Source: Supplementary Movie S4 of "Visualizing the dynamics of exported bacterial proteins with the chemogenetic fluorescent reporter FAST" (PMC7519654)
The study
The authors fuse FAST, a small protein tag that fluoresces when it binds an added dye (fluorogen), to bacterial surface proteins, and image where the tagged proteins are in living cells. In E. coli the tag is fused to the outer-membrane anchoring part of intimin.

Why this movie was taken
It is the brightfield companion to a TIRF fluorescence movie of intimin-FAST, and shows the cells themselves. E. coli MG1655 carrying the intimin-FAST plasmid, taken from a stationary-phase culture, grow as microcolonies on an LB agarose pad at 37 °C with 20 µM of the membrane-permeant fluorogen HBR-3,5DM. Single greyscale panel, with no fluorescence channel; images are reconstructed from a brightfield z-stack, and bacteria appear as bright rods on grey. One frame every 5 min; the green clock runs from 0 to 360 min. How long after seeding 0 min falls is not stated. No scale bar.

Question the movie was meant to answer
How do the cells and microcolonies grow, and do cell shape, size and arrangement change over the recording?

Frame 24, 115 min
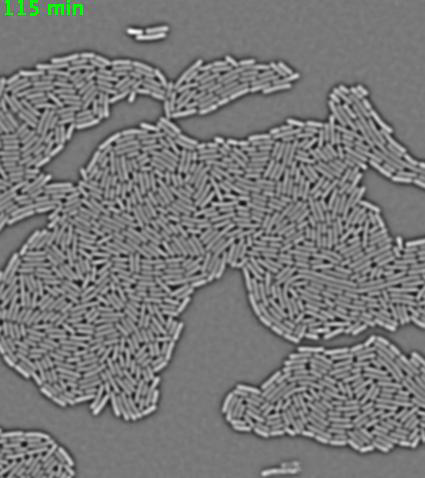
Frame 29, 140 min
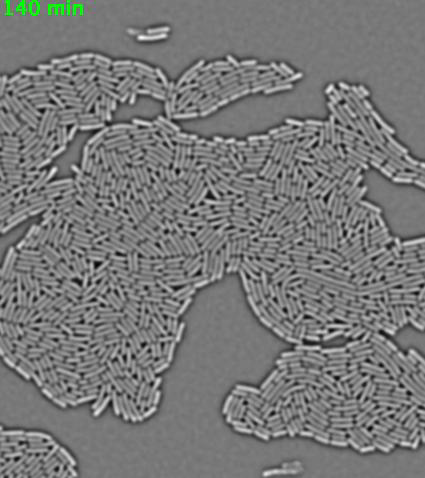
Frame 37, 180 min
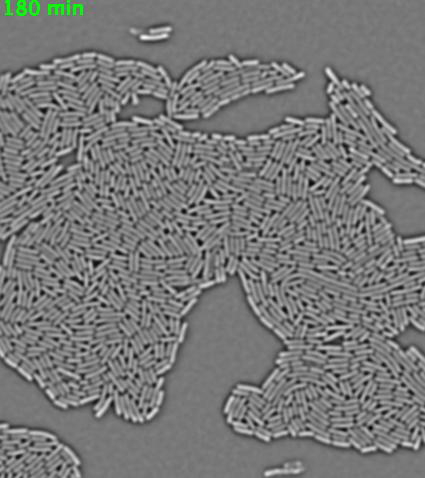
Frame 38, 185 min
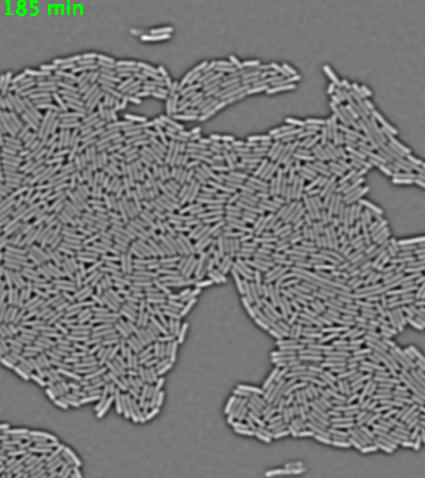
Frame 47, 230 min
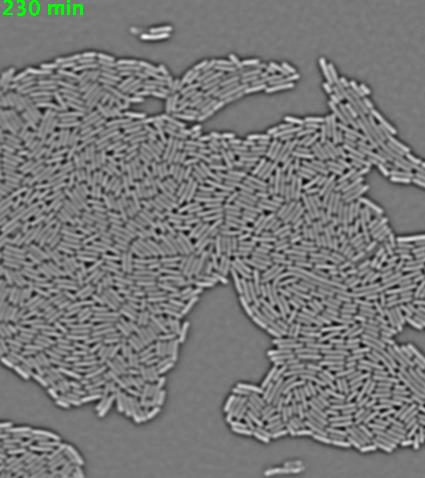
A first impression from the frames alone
Within one frame the sheet pulls together and a free margin retreats. Seen: between 180 and 185 min the slit and the pocket beside the arc vanish, interior voids shrink, and a margin facing open agar moves inward, while the wedge and lower lobes stay put. Established: growth pressure pushes free margins outward. Inference: a cohesive force acts here, probably capillary attraction as a liquid film thins, or pad deformation. The colony would then behave like a wet granular raft that grows, jams and is pulled together by the film, and part of the apparent fusion would be capillary collapse rather than growth.

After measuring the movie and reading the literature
Bacterial sheet suddenly slid sideways, not pulled together
Between two pictures taken five minutes apart, a block of tightly packed bacteria slid about one micrometre sideways and closed a gap; the sheet loosened slightly rather than contracting, and what set it off (stored growth pressure, a jolt to the sample, or a liquid film) was not tested.

First, what could not be tested: no movie here has beads, fast frames, a stress measurement or killed cells, so the cause of this event is inferred. It was seen once at this size, in one field.

Between 180 and 185 min the bacterial sheet changes abruptly. Non-affine motion is 3.3 px, against 0.24-0.50 px in the eight preceding intervals. This is not an image-alignment fault: the fluorescence movie of the same field shows the same local displacement pattern, and three of three detached objects stay within 1 px.

What moved is not what the first reader described. The central band and right-hand colony slide left together, by about 10 px (about 1.2 um) at the left end and 1-5 px at the right, with shear at the flanks. The slit ahead closes. The sheet expands by about 1.5%, the centre block by 2.5%. A tracked region right of centre becomes looser, its voids rising from 0.119 to 0.129; against that, voids dip slightly in two other regions. A margin on the right retreats by 1-3 px, but the margin facing the central bay advances 6-7 px. A translating block does both; a contracting raft should draw both inward.

Growth had nearly stopped: expansion per frame had fallen from 0.021 to 0.001, then jumped to 0.012 in this interval, and earlier bursts also carried extra expansion. This fits release of growth compression held by friction or adhesion. Adhesion rupture under growth load, with sudden displacement of single cell poles, is known in the same kind of chamber, and compression and friction under agarose are established. What is left as new is one collective case.

Was it jolted? At frame 38 the fluorescence field jumps about 7 px and returns. I therefore scanned 120 intervals in two fields. Six of eight bursts have no such excursion, and two of four excursions have no flagged burst. The other two coincide, one in each field, where about 0.3 would be expected by chance; I chose that comparison after seeing the data. A trigger is plausible for this step, but bursts do not generally need one.

A capillary pull at the slit is not excluded, since displacement is largest there, though release at that end predicts the same. The net expansion, the advancing margin and the persistent open bay count against it; the pad is sealed. Local pad deformation also remains possible, because detached objects moved unequally in an earlier burst.

No part of the source paper that I read or viewed mentions the event; Fig. S6 shows the field before and after, and Fig. S5 plots only intensity.

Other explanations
1. Spontaneous growth-driven slip, no trigger, about 30% (included in the 70%). For: 6 of 8 bursts lack an excursion. Against: growth was almost over by 175 min, yet this is the largest step, and it coincides with an excursion.
2. Capillary pull across the slit or film thinning, about 15%. For: displacement is largest at the slit end and decays rightward, as a pull from there would give (release at that end predicts the same); one free margin retreats 1-3 px; voids dip slightly in two polygons. Against: net expansion, bay margin advances 6-7 px, open bay persists; pad sealed under a coverslip. No film is imaged, so untested.
3. Local pad deformation or delamination, about 12%. For: at 17-18 detached objects move unequally (+6, +3, +5 px), so pad shear does occur; the excursion at 37-38 shows the sample or optics were disturbed. Against for 37-38: 3 of 3 detached objects stay within 1 px.
4. Registration, splice or reconstruction artefact, about 3%. Against: TIRF shows the same field and the new arrangement persists.

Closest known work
Nearest: PMC5856753 (opened, selected passages): E. coli microcolonies in the same kind of agarose-coverslip chamber; growth forces rupture polar adhesions, and adhesive force drops when a pole is suddenly displaced. Same: rupture under growth load, abrupt displacement. Differs: individual poles, not a block of hundreds of cells near growth arrest.
PMC4208374 (opened, selected passages): E. coli monolayers compressed vertically and radially by agarose and friction. Same: compression and friction. Differs: no sudden block slip in the passages read.
PMC6533293 (abstract opening only): stress and friction drive buckling and edge instability in chaining B. subtilis.
Left as new: one collective slip with its displacement field, seen once at this size. Searches for stick-slip, avalanches, stress bursts and capillary cohesion found nothing closer; open-access titles and abstracts only.

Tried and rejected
My first reading, that a jolt probably triggered the step, was weakened by the full scan: 6 of 8 bursts have no excursion and 2 of 4 excursions no burst. Whole-frame phase correlation gives only sub-pixel jitter and misses the slip. Global void fraction is confounded by the closing slit and was remeasured in moving regions. Centroid tracking of the bottom pair was unstable (+-5 px in quiet frames); replaced by template matching. Small-pocket segmentation failed. Blur as a cause: frame 38 is sharp (27.0 against 26.8), frames 48 and 59 are blurred without a large slip. TIRF brightness drops at 24-25 and 62-63 come with no displacement.

